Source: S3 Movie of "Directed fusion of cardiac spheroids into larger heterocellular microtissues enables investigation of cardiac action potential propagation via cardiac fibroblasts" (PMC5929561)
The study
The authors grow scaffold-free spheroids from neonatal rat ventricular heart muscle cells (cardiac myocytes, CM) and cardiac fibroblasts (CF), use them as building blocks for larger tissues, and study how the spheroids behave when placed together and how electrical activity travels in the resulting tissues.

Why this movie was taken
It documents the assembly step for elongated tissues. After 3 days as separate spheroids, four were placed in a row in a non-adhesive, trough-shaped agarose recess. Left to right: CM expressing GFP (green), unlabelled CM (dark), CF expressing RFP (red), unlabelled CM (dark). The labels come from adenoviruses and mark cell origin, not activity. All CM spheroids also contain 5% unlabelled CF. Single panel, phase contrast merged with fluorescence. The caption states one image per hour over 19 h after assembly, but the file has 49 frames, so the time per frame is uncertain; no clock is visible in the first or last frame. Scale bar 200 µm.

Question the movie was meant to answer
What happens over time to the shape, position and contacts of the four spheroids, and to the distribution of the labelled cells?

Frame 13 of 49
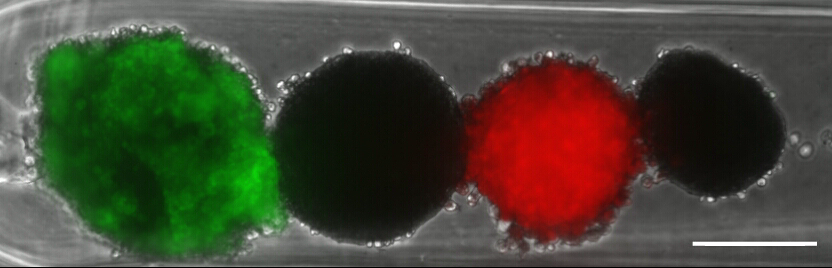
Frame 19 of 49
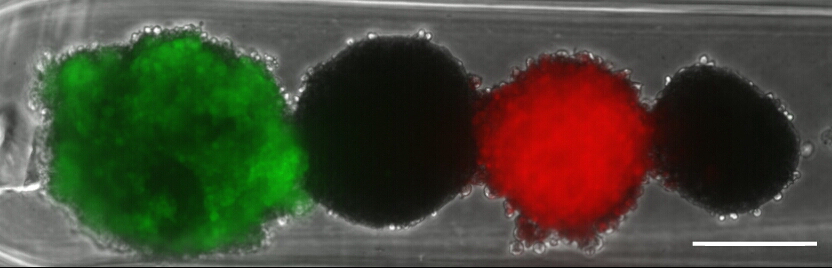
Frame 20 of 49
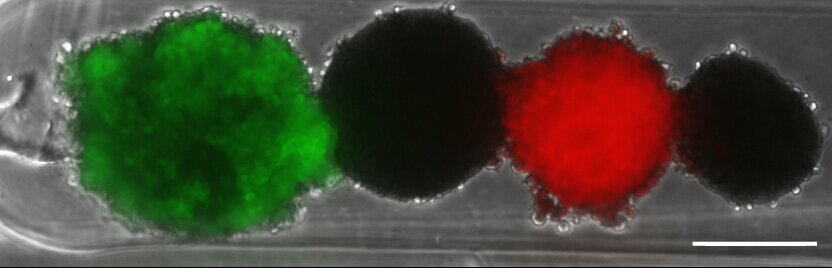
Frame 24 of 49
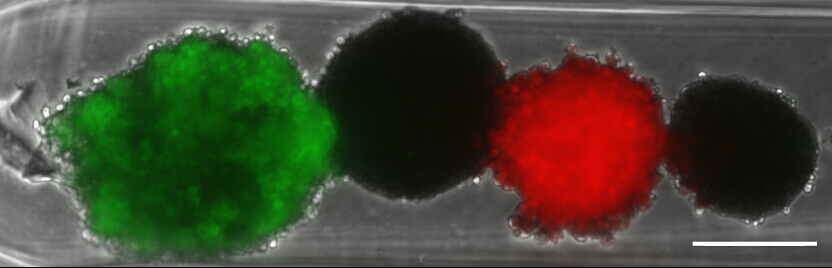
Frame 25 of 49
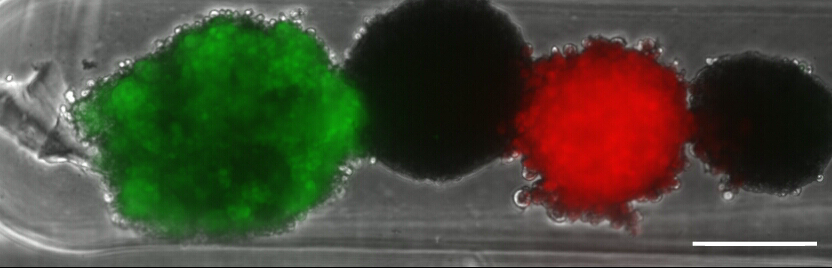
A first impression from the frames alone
The chain buckles into a lasting zigzag before most of its shortening, with a change of bending direction. Seen: the large myocyte spheroid first sits slightly to one side of the line joining its neighbours (to about frame 16), then crosses it and moves toward the opposite wall over frames 17-25; the kink persists to frame 49 while the contacts deepen. Inference: a free chain pulled only from its ends should straighten, so this bend needs a turning moment at the joints, such as one-sided cleft closure, or compression against a resisting end. Cohesive spheroids reducing free surface may begin folding toward a compact cluster before their necks stiffen. Elongated constructs might therefore lose straightness in an early pliable period. Dish shifts at frames 20 and 25 fall within the bend and could have contributed.

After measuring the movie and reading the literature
A row of heart spheroids kinks while fusing
In one row of four fusing heart-cell spheroids, an irregular end clump attached to a stray fragment turned by about 30 degrees while its neighbour moved sideways, leaving that row kinked; what caused it could not be tested.

The cause of this kink cannot be tested here: only one row was filmed assembling, a stray fragment is attached to it, and there is no fixed, contraction-blocked or fragment-free row.

What is seen, in 1 of 1 row, is a real and lasting kink. After registering the field to the trough, the large dark myocyte spheroid begins 21-27 µm to one side of the line between its GFP and fibroblast neighbours, returns to the line by frames 14-17, and then moves out again, to 73 µm at frame 27 and 94 µm at 36, ending at 81 µm. Most of this comes when only about a third of the total shortening has happened. The reported reversal of bending is not confirmed: the first and last bends are on the same side, and the opposite phase is at most 5 µm.

The first reader missed that the irregular GFP aggregate turns, by 29 degrees in frames 16-27 (a synthetic turn was recovered). It touches its neighbour with its lower corner, leaving an open cleft above, and its other face is attached to a translucent fragment. Turning and sideways motion coincide (r = 0.81 at zero lag).

My best account, at about 45%, is that the two roll against each other under uneven pull while the joint is pliable, with the fragment resisting. Several results go against a simple version in which the aggregate carries its neighbour: the correlation's flanks lean toward sideways motion first, the two move in opposite senses in frames 1-10, and the link turns only 13 degrees. All four bodies also slide right during the bend, so drift is not excluded. The first reader's cleft-closure idea stays open: the upper half-neck grew before the kink, then paused as it began. Continuing folding to a compact cluster is disfavoured, since the kink levels off while 36% of the shortening remains. The field hops start after the bend and later ones bring none.

No other opened movie shows a row assembling. Fig 7B prints this row straight at 7 h and kinked at 20 h; the passages read do not discuss it. One all-myocyte row stays nearly straight and three finished rows look crooked. Rotation during pair fusion is already measured elsewhere. What is left as new is one row in which an end aggregate's turn accompanies a kink: a modest new case of a known kind.

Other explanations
1. The fragment as main cause, by tethering and release (about 20%). For: attached face; fragment emerges in frames 17-24 as turning starts. Against: its abrupt shift at 38-39 gives no turn (31.5 to 31.9 deg).

2. One-sided cleft closure starts the bend, the first reader's idea (about 20%). For: strong asymmetry at joint 1, and the upper half-neck grows from 1 px (frame 7) to 30 px (frame 15) before the kink. Against: it then falls to 22 px at 18-20 and rises again only from 21, after sideways motion began. These half-necks are measured from a line that moves with CM2, so they cannot decide order.

3. Disturbance, sliding or flow (about 10%). For: all four bodies move right during the bend, and hops fall inside it. Against: the bend starts at 17-19, before the first hop; hops return to the same places and those at 42-44 bring no bend.

4. Compression against a resisting end (under 5%). The far end moves too; the trough's right end is out of view.

5. Continuing folding to a compact cluster (under 5%). The kink plateaus near 38 deg from frame 36 while 36% of shortening remains.

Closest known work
Nearest opened: PMC9461702 (keyword passages). Automated spheroid-pair fusion that extracts upper and lower intersphere angles and doublet rotation, and cites Susienka 2016 (not opened) on rotation. Same: rotation during fusion is a recognised measure. Left as new: turning of one end aggregate within a row, coinciding with a lasting kink, in one row.

PMC5929561 (source, opened in part): prints the kinked endpoint in Fig 7B; passages found do not comment on it.

PMC6308197 (keyword passages): rod microtissues in agarose shorten by about half in 24 h. Same: shortening in a non-adhesive mold; differs: seeded cells, and no bending passage found.

PMC8097322 (keyword passages): fused organoid tubes keep a prescribed elongated shape; a contrast case with a stiff epithelial shell.

PMC10419262 (abstract opening only): drifting and fusion of spheroids in concave agarose wells.

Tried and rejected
Rejected: stage hops as a false bend; reversal of bending direction; GFP threshold as source of the offset. Withdrawn on re-check: that cleft closure clearly follows the bend, because the upper half-neck also grew before it, and that zero-lag correlation favours the aggregate as driver, because its flanks lean the other way. Limits: CM2 is cropped at the top in several frames and fitted from its visible arc; the small myocyte spheroid is oval and its fit noisy, so joint 3 and its vertical moves are not used as evidence. Searches on bending rows, arrested coalescence and triplet restructuring found no match.

